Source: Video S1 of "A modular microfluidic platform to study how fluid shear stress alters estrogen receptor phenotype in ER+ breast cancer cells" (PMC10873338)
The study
The authors built a microfluidic device that pushes suspended MCF-7 cells (a human estrogen receptor positive breast cancer line) through a long serpentine channel, to mimic the fluid shear stress met in blood vessels, and then examine the cells' proteins.

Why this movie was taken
It is a high-speed light microscopy test of how the shearing device works. Live MCF-7 cells in suspension are driven by a syringe pump through the shearing device, whose channel is 70 x 100 µm in cross-section and 1 m long (nominal 10 dyn/cm2, 7 µL/min, about 60 s to pass through the whole channel). No fluorescent marker is described; the image is transmitted light in grey. The view shows straight channel stretches and U-turns of the serpentine. The label gives a field of 2662.4 x 2662.4 µm and a stack of 300 frames; the time between frames is not given. The file has more frames than the stack, so images may be repeated.

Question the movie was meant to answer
How do the cells travel along the straight stretches and turns, where do they lie relative to the walls, and are they single or grouped?

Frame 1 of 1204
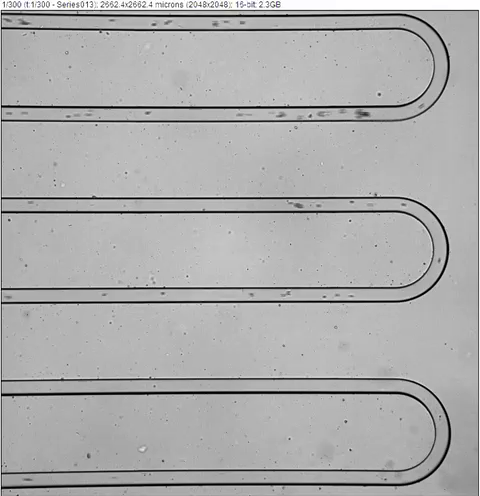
MCF-7 cells, detached from their epithelial neighbours, are being carried in suspension through a serpentine microchannel that imitates the shear a tumour cell meets in a blood vessel. These cells normally grow attached and joined by E-cadherin, so they can travel as singles or cling together. A syringe pump drives the flow, which should be laminar: fastest mid-channel, with the steepest shear at the walls. The nominal 10 dyn/cm² therefore describes wall stress, and each cell's exposure depends on its position and transit time. The study asks whether this loading alters the estrogen receptor; this movie can only test the transport.

The cells already occupy several passes, but unevenly: the upper two loops carry many and the lowest only a few. Most appear as separate small bodies, while darker, larger patches in the top loop's lower limb and the middle loop's upper limb are probably clusters, or cells overlapping in depth. Most lie well inside the lumen, some off-centre, with no obvious layer coating the walls. Their stretching along the channel is probably motion blur: the stated flow averages about 17 mm/s, and this modest stress should barely deform them. One still frame cannot show the flow direction or whether any cell is stuck.

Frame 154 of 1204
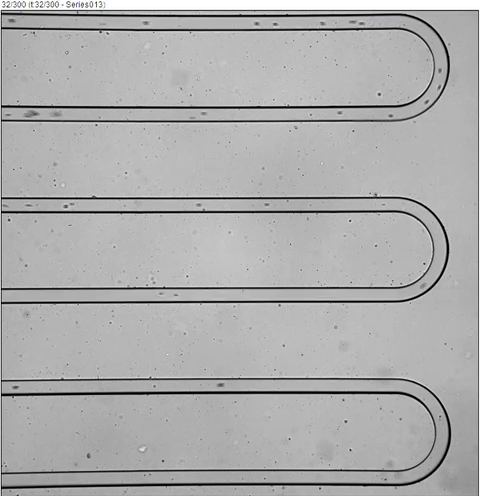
The pump is sweeping the MCF-7 cells through without visible lodging: the population in every pass has been replaced, and no cell-sized body keeps its place. Cell patterns move toward each U-turn along its lower limb and away along its upper limb, so flow probably runs from the bottom loop to the top one. The loops carry different loads, and their connecting channels lie outside the view, so neither feeding order nor delay is shown. The suspension arrives in uneven bursts, perhaps because cells settle or clump in the syringe.

The cells do not share one speed. In the middle loop, a smeared clump covers about 370 µm per stack image and overtakes crisp single cells covering only about 190–220 µm. All lie near mid-width, so they probably ride at different depths, the slow ones near the floor or ceiling in steeper shear.

Most cells travel singly, including three rounding the top bend. At a Reynolds number near 1, bends should hardly push them outward. One dense group entered the top turn still compact, and a second passed later, favouring clusters over chance overlap, though shared E-cadherin junctions remain a guess.

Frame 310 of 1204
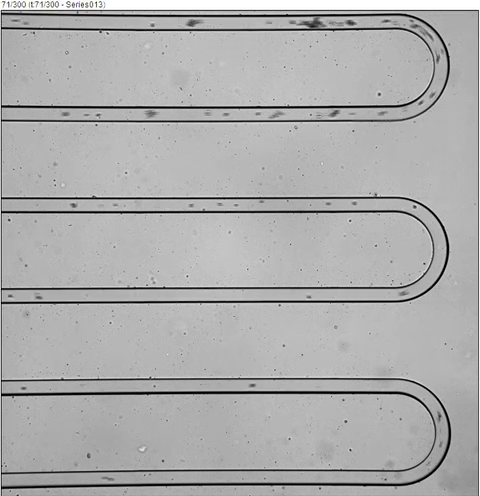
A concentrated burst of MCF-7 cells is passing through the top loop, led and followed by smaller groups. Its densest mass appears in the lower limb, rounds the U-turn among scattered cells and reaches the upper limb still compact. Staying together through the bend supports real aggregates, perhaps cells held by incomplete dissociation or E-cadherin, though overlap in depth prevents counting them. A smaller group ahead gains distance, from about 290 to 680 µm, as expected if a bulky aggregate spans slower fluid near the walls and lags the mid-channel flow. Cells inside it may be shielded while its outer cells feel more shear.

Repeated passages around this turn strengthen the bottom-to-top direction. In the middle loop, a clump entering behind a file of slow cells passes them one after another, at nearly twice their pace, and leaves them behind unchanged. A bulky group can therefore also be the fast traveller, which fits depth setting speed, and passing close in projection does not make cells stick. The lower loops otherwise carry mainly sparse singles and small groups, some off-centre, with no visible lodging.

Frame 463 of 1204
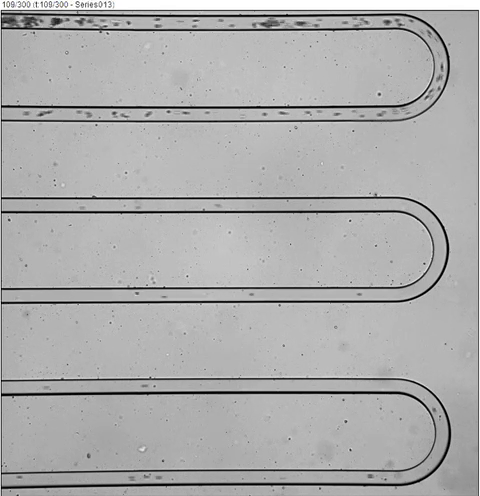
A larger burst of MCF-7 cells has crossed the top loop: its dense head appeared in the lower limb, rounded the bend and has now reached the far end of the upper limb. It covers similar path lengths per unit of recording before, through and after the turn, so the bend does not measurably hold it up, as expected for pump-driven laminar flow.

The head, tight on entering, becomes a looser chain of dark clumps and separate cells past the bend. Velocity differences across the lumen could spread it this way, so part of the burst is probably crowded suspension rather than one adherent aggregate; this tempers my reading of compact passage as proof of real clusters. No junction is seen breaking.

Behind it come mostly singles and small groups spread across the lumen, with no outward crowding in the bend. The lower loops carry only a few cells, so crowding, and probably shear exposure, varies between cells at the same pump setting.

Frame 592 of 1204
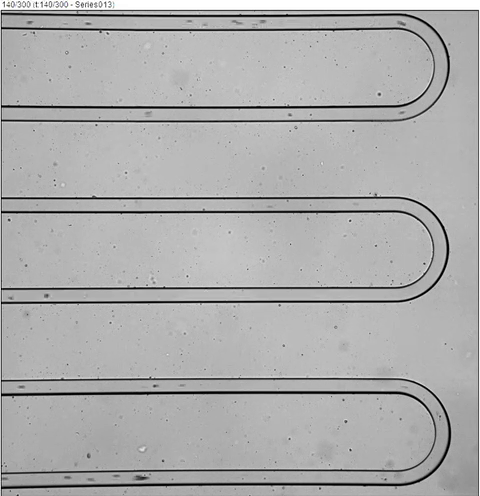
The burst of MCF-7 cells has drained out of the top loop, leaving spaced singles and small groups. No cells stay on the walls where the crowd passed, so the cells show no lasting adhesion during this brief passage, as expected when sustained flow carries them past before integrin contacts can mature.

Within the burst's tail, one dark clump entered the lower limb, neared the turn and emerged in the upper limb still compact, covering about the same path per stack image before and through the bend. Unlike the burst's head, it did not visibly loosen, which favours a real multicellular aggregate, perhaps held by residual E-cadherin junctions, although overlap in depth remains possible.

The lowest loop also carries compact groups: one travelled toward its turn earlier, and another is now in its lower limb behind an almost empty stretch. Clumps are therefore not confined to the top loop, and the supply remains intermittent.

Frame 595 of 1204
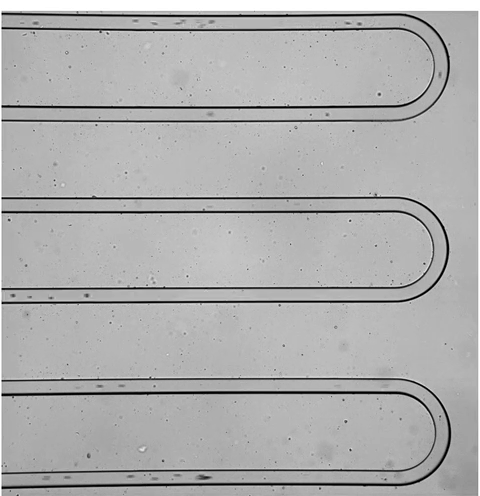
The MCF-7 cells are again travelling at clearly different speeds, best explained by different depths in the channel. In the lowest loop, a dark clump and the smaller bodies behind it advance about 350 µm toward the turn with their spacing almost unchanged. Over the same interval, two compact cells in the lower limb of the middle loop cover only about 220 µm, as does a single cell in the top loop's lower limb. Faint cells in the middle loop's upper limb keep the faster pace, so a change in pumping cannot explain the difference.

The slow cells lie near mid-width, so they are probably nearer the floor or ceiling, perhaps because dense cells settle; depth is also the taller dimension of this channel. They would then meet a steeper velocity gradient for longer. "Mid-lumen" in my earlier notes therefore meant centred in width only. The clump does not lag its neighbours here, which weakens my suggestion that aggregates generally do.

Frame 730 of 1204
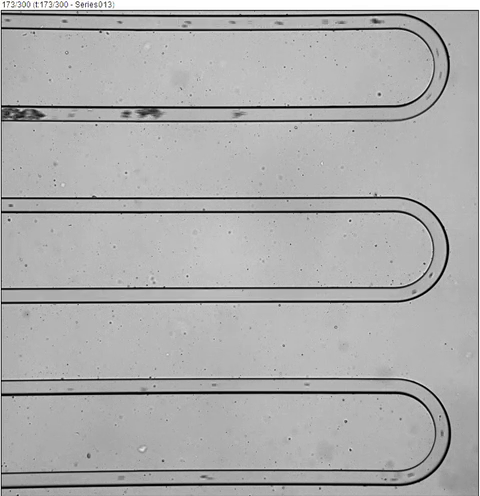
A new crowd of MCF-7 cells is entering the top loop's lower limb, after a looser group and then a stretch of spaced singles. Two dense masses, the rear one still arriving and filling most of the lumen, follow a smaller clump. Cells this crowded should collide and partly screen one another from the flow, so their stress probably differs from the single-cell value. Whether they adhere or are merely packed cannot be told yet.

The lowest loop's dark clump rounded its turn and reached the far part of the upper limb still compact, keeping roughly 340 µm per stack image. That speed probably places it near mid-depth, where shear is gentle, so staying together favours a real aggregate but says little about its junctions.

The middle loop shows that slow cells stay slow. A file of seven crisp cells, followed by another of about six, crossed both limbs and the bend at about 220 µm per image, the first seven keeping their order while a fainter, faster body ran through it at about 335 µm. Cells therefore seem to keep to their own depth instead of drifting quickly toward mid-channel. Only a few remain there now, and no lodging is visible.

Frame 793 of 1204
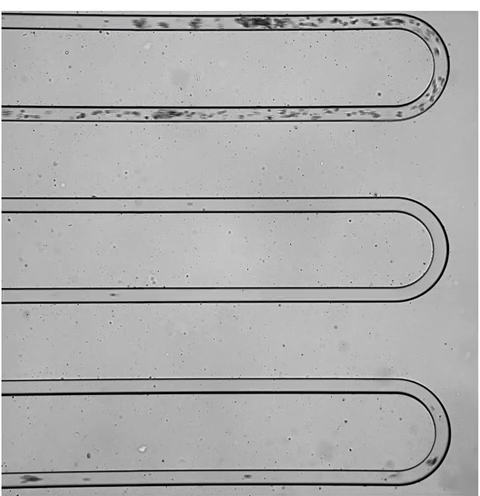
The crowd of MCF-7 cells is sorting itself along the channel by speed. The smaller dense clump entering the top loop advances roughly 290 µm per stack image on the straights, whereas the lumen-filling mass behind it manages about 230 µm in the lower limb. Their separation roughly doubles by the time both have rounded the bend, and little clumps just ahead of the large mass also pull away. A body spanning most of the cross-section averages fast central and slow near-wall fluid, so it probably moves closer to mean flow. My earlier weakening of the aggregate lag therefore holds only for clumps small enough to ride mid-depth.

The large mass keeps a dense core beyond the turn, but a long train of separable cells follows it, spread across the lumen width. This may be a cohesive centre within crowded suspension; overlap prevents certainty. Those cells probably experience very different shear.

The middle loop stays sparse, while another clump reaches the lowest loop's turn. No lodging is visible.

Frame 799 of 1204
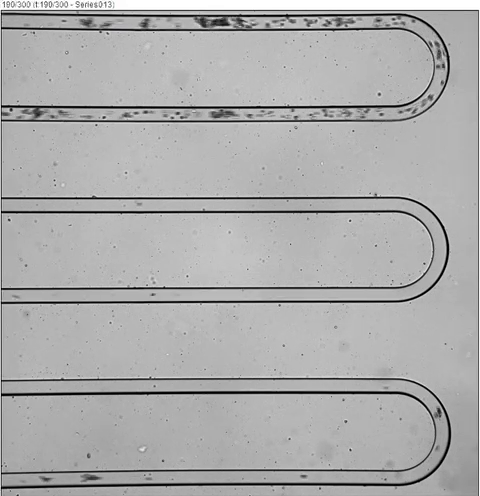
The dense MCF-7 mass in the top loop is a slow-moving body that the flow is drawing neighbours away from in front and pushing up to from behind. Over one new stack image its core advances only about 230 µm and keeps its length, while two clumps ahead cover nearly 300 µm. A compact clump behind it, still in the lower limb, covers about 310 µm, closing the path between them by roughly 80 µm. Speed differences can therefore gather cells as well as disperse them, so some crowding may arise within the channel, not only in the syringe; no collision is visible yet.

A single cell in the middle loop's lower limb travels about as slowly as the mass. Its lag could thus reflect a position near the floor or ceiling, and need not come from spanning the lumen as I proposed.

Fresh clumps enter both the top and lowest loops, while the lowest loop's earlier clump passes mid-turn still compact.

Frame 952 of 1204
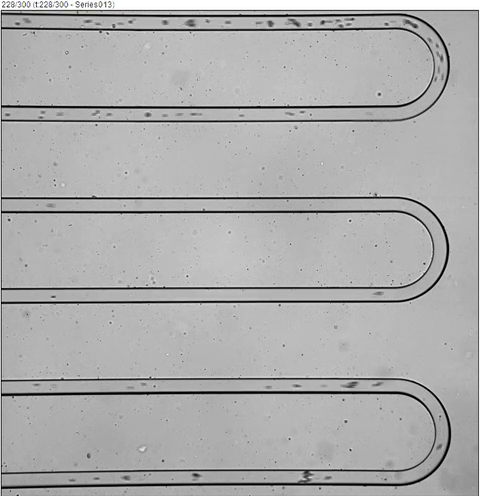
Two large MCF-7 clumps show how a body's hold on the cross-section can set its speed. In the lowest loop's lower limb, a clump entered lying obliquely along the channel, about 160 µm long, at roughly 330 µm per stack image. It then swung upright and now stands across the whole lumen, about 90 µm long, and its pace has fallen to roughly 210–250 µm. Reaching into slow fluid at both side walls would brake it, which supports my explanation of the top loop's slow mass, although a change of depth could contribute. Turning as a unit also favours joined cells.

The middle loop's clump is the counter-example. It stayed a wedge, narrow end leading, through lower limb, bend and upper limb, about 150–195 µm long, and kept about 310 µm per image although it spans much of the width. Faster mid-channel fluid would draw out a loose crowd, so contacts between its cells probably resist dispersal, perhaps E-cadherin junctions. Touching both walls, not size alone, may be what slows a clump.

The top loop's dense mass left view before the clump behind could reach it. Smaller groups and singles follow. No new lodging is visible.

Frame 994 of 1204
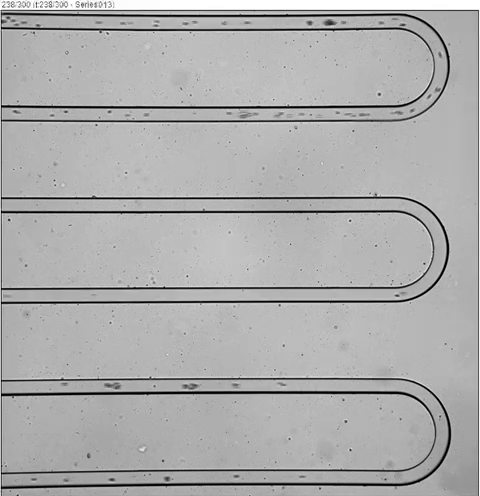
The lowest loop's upright MCF-7 clump has realigned and come apart. Near the bend entry it folded, then shed a piece that moves at about 250 µm per stack image; the rest lies along the channel again and, on leaving the bend, regains roughly 320 µm, opening a gap of about 240 µm. Its contacts were therefore too weak, or too few, to hold all its cells.

Two cells in the middle loop show how suspended cells can look paired without being joined. A crisp cell crosses the lower limb at about 190 µm per image while a fainter, more smeared cell behind it covers about 370 µm, catches up and is now level with it at the turn. They probably lie at different depths, the slow one close to the floor or ceiling, where it would meet steep shear for about twice as long. A clump seen in a single frame may be such a crossing.

A dense clump in the top loop is better evidence of adhesion: it crosses the lower limb, bend and start of the upper limb compactly at about 330–350 µm. The middle loop is nearly empty and the top loop is thinning, so supply remains intermittent. No lodging is visible.

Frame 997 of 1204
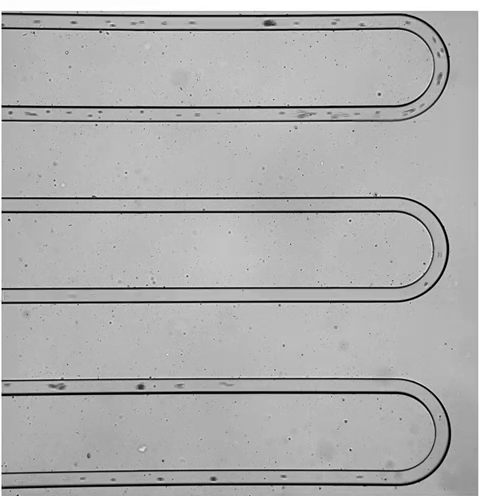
The two MCF-7 cells at the middle turn have passed one another, confirming a crossing and not a bond: the faint cell covers about 310 µm of the bend and pulls well ahead, while the crisp one covers only about 170 µm.

The same speed difference is bringing bodies together elsewhere. In the top loop's upper limb, the dense clump advances about 340 µm and has reached a slower cell ahead, now hidden within its outline. Contact requires a shared depth; otherwise they will separate again.

In the lowest loop's upper limb, the rear clump shortens from roughly 95 to 50 µm and darkens, its back edge travelling farther than its front. Its two parts came into this limb as separate bodies, the rear one faster, so this is most simply the fast clump sliding over the slow piece shed at the bend, at another depth, and not a joined aggregate turning. The clump ahead keeps its lobed outline over about 310 µm, which better supports cohesion. No lodging is visible.

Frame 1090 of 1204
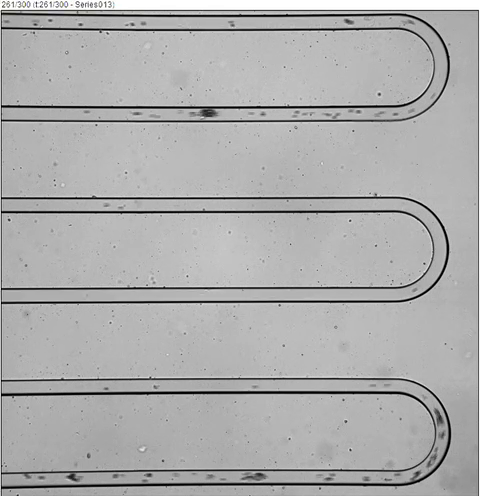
Both close encounters between fast and slow MCF-7 bodies ended in separation. In the top loop, the slow cell reappeared behind the dense clump, unchanged at about 240 µm per stack image; in the lowest loop, the fast clump emerged ahead of the slow piece. Neither pair stuck, so overtaking probably happened at different depths. The middle loop's slow cell also stayed slow, at roughly 180–190 µm through the bend and visible upper limb, which suggests that starting position could set a lasting difference in shear dose. One loop cannot show whether this persists over the full metre.

The lowest loop, usually sparse, now carries a crowd. One clump crossed its lower limb, bend and upper limb at a steady 325 µm, alternately standing across the channel at about 50 µm long and lying along it at 100–115 µm. It probably tumbles in the velocity gradient as a joined aggregate. A later chain of clumps now fills the bend near mid-width, over about the same path length as on the straight, so the turn neither compresses nor flings it outward.

A very dense mass has entered the top loop at about 290 µm per image, perhaps an aggregate. No lodging is visible.

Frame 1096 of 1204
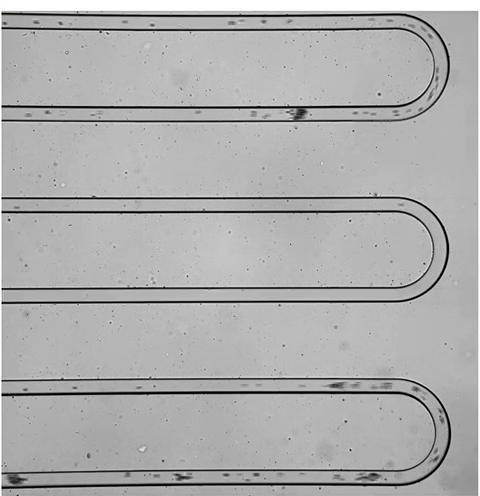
The dense MCF-7 mass in the top loop is reorienting in the flow. On entering, it lay along the channel with a ragged tail; it then tilted, and now stands obliquely across most of the lumen, shorter along the flow but still compact. This suggests a cohesive aggregate tumbling in the velocity gradient, though loosely packed cells rearranging could look similar. Its pace is now about 250 µm per stack image, below its earlier 290, perhaps because it reaches more of the slow near-wall fluid. Cells ahead gain roughly 120 µm on it, while a small group behind closes by a similar amount.

In the lowest loop, the chain leaves the bend, its leading clump covering about 310–340 µm per stack image and its last recognisable group nearer 300. The chain therefore lengthens, as expected of loose neighbours at different depths, while two clumps in the lower limb stay compact. Another dense clump is arriving there, so this loop is no longer sparse. No lodging is visible.

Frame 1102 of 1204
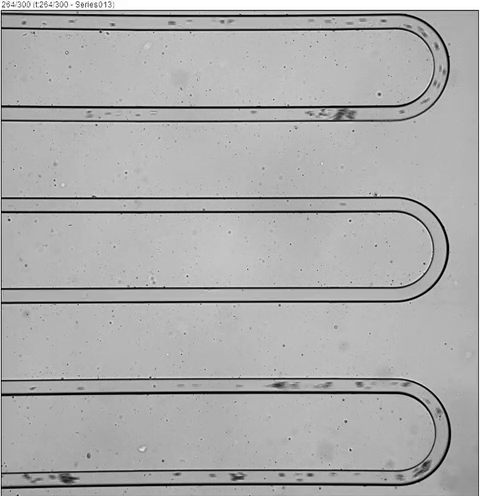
In the top loop, a faster group of MCF-7 cells catches up with the slow dense mass, while the mass itself loosens. The group covers roughly 310–320 µm in one new stack image against about 255 µm for the mass, nearly closing a gap of some 130 µm. This supports speed differences gathering cells within the channel, but contact or adhesion is not shown because the group could pass at another depth.

The mass advances farther at its front than at its rear, lengthening from about 95 to 130 µm and opening into oblique bands. My tumbling, cohesive aggregate is therefore less secure: velocity differences may be drawing out loosely packed cells, although a flexible aggregate could also unfold.

In the lowest loop, a clump enters the bend still compact at about 320 µm per stack image, better evidence for cohesion. Another large clump and small followers are fully in view behind it. The middle loop holds one clearly visible cell, so supply remains uneven. No lodging is visible.

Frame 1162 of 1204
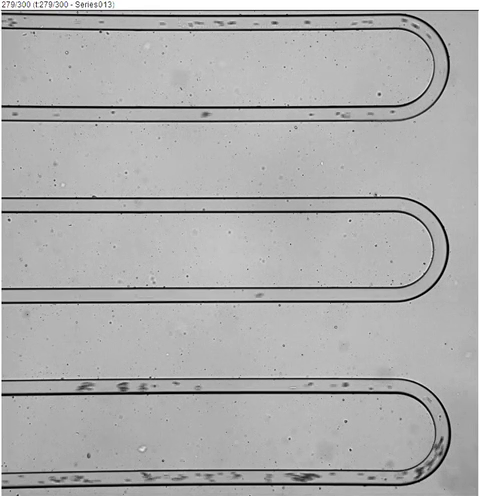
The flow is separating dense MCF-7 groups rather than welding them together. In the top loop, the slow mass shed the lobe that had opened at its front: this dark clump pulled ahead at about 335 µm per stack image while the mass kept about 265, and their gap widened from about 120 µm at the bend entry to 660 µm along the upper limb. The faster group that caught the mass from behind did not pass it. Its cells stayed at the mass's rear at first and then appear to trail about 200 µm behind, so the encounter formed no lasting larger aggregate. The mass itself kept a compact core.

In the lowest loop, the large clump stayed together into the bend but leaves it as two groups, whose spacing roughly doubles to about 200 µm. Any contacts between those groups were probably weak or absent.

A new crowd follows in the lowest loop, its broad, dense core advancing at about 320 µm per image while its leaders take the bend near mid-width. The middle loop emptied of visible cells before one small body entered. No lodging is visible.

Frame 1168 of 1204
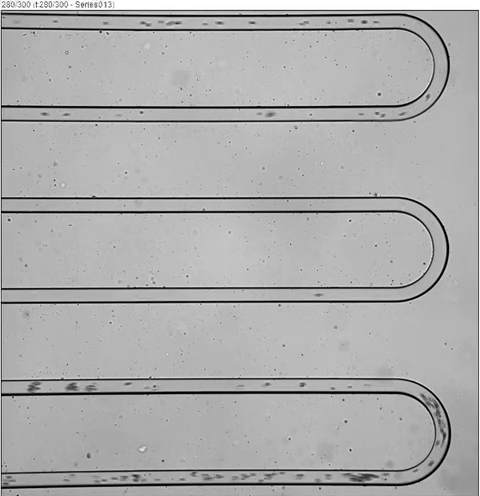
The large MCF-7 clump that split in the lowest loop is hardly spreading now: its two groups and the smaller one behind all cover about 285 µm along the upper limb, and the spacing of the two stays near 210 µm. Unconnected cells at matching depths can share a speed, so equal pace is not proof of adhesion. The leading group shortens from about 105 to 85 µm, perhaps by turning in the velocity gradient.

Behind them, the crowd's leaders follow the bend without piling against its outer wall, but as a longer strand, probably loose cells at different depths. The dense core still arriving advances about 320 µm with little visible loosening.

In the top loop's lower limb, one clump covers roughly 355 µm while a small body covers only about 160 µm. That body lies only about 10 µm off mid-width, well clear of the side walls, so its slowness again points to a position near the floor or ceiling. The middle loop still carries only one small body. No cell-sized lodging is visible.

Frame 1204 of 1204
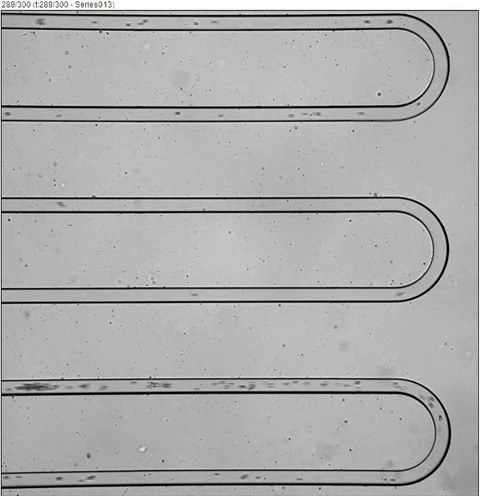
The largest MCF-7 mass in the lowest loop crosses the bend and nearly the whole upper limb without dispersing. It averages about 340 µm per stack image beyond the bend and remains roughly 190–250 µm long, good evidence for cohesion, although crowded cells at matching depths could also stay together. The strand ahead has regrouped into clumps that keep a nearly constant lead of about 720 µm; behind the mass, singles and small groups trail across the lumen as the crowd drains away.

In the top loop, the small slow body has averaged only about 170 µm per image all the way to the bend, holding its place about 10 µm off mid-width. It neither drifts sideways nor speeds up, as expected of a cell keeping its depth near the floor or ceiling.

The movie ends with no visible cell-sized lodging or wall build-up at bends. Singles and groups share one flow, but their shear probably differs with depth and crowding. Any estrogen receptor response remains beyond these images.

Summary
MCF-7 cells, detached from their epithelial sheet, are carried by pump-driven laminar flow that mimics shear in a blood vessel. Shear should be steepest at the walls and weakest mid-channel, so a cell's load depends on where it rides. The interval between images is not given, so times are frame numbers. Cells entered each visible loop by its lower limb and left by its upper limb. Supply was intermittent: bursts entered the top loop around frames 265 and 382, the second thinning out by about 590; the densest crowd came at about 715–880, with a smaller one at about 895–985. The usually sparse lowest loop carried crowds from about 1057 to the end, and the middle loop stayed mostly sparse. From the start, neighbours moved at different speeds, about 150–230 µm per stack image for slow cells and 300–370 µm for fast ones, probably because they ride at different depths. Some groups loosened, tumbled or broke up (931–994, 1102–1162), while others rounded bends compactly (505–562, 817–880, 1162–1204). No cell visibly lodged.

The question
The movie answers it partly. Transport is clear: cells pass along straights and through U-turns without visible lodging or wall build-up, and any slowing in the bends is no more than about 10%. Across the width, compact cells and small groups stay mostly central: about 80% lie within roughly 16 µm of mid-width in a channel 70 µm wide, and this does not shift outward in the bends. Distance from the floor and ceiling is not visible and is only inferred from speed. Singles and groups travel together, but overlap in depth can imitate a group, as crossings at 994–1006 showed, so the proportions of singles and true aggregates remain unresolved. Related work with a channel of the same size diluted the cells and added a surfactant to prevent clumping (PMC11240898). Shear on each cell and receptor responses are not shown.

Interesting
First, slow cells stayed slow: files of cells kept about 220 µm per image around the whole middle loop (595–721), and others did so later (994–1090, 1162–1204). Lasting positions near the floor or ceiling could give some cells a larger shear dose. I am confident of the speed difference, less of its cause. Side-view imaging or three-dimensional tracking, with density-matched medium, would test settling.

Second, clumps behaved differently under the same flow. One kept a wedge form around the loop (817–880), one tumbled intact (1006–1069), and one slowed from about 330 to 210–250 µm when it stood across the lumen, then shed a piece (931–994). Residual E-cadherin junctions could hold some and shield inner cells; the molecule is a guess. In another breast cancer line, clusters broke up more as wall shear rose over 6 hours (PMC7808575). Calcium chelation or E-cadherin-blocking antibody, with membrane-labelled cells, would test it, followed by comparing receptor levels in sorted singles and aggregates.

Third, the clearest overtakings ended in separation (frames 172–226, 994–1015), and a mass caught from behind shed its front clump and did not visibly grow into one larger body (1102–1138). Over this short stretch, speed differences bring cells together but no lasting capture was seen; depth differences are the likely reason. Group size could still change along the metre. Mixing two differently labelled populations and counting mixed aggregates at inlet and outlet would test this.

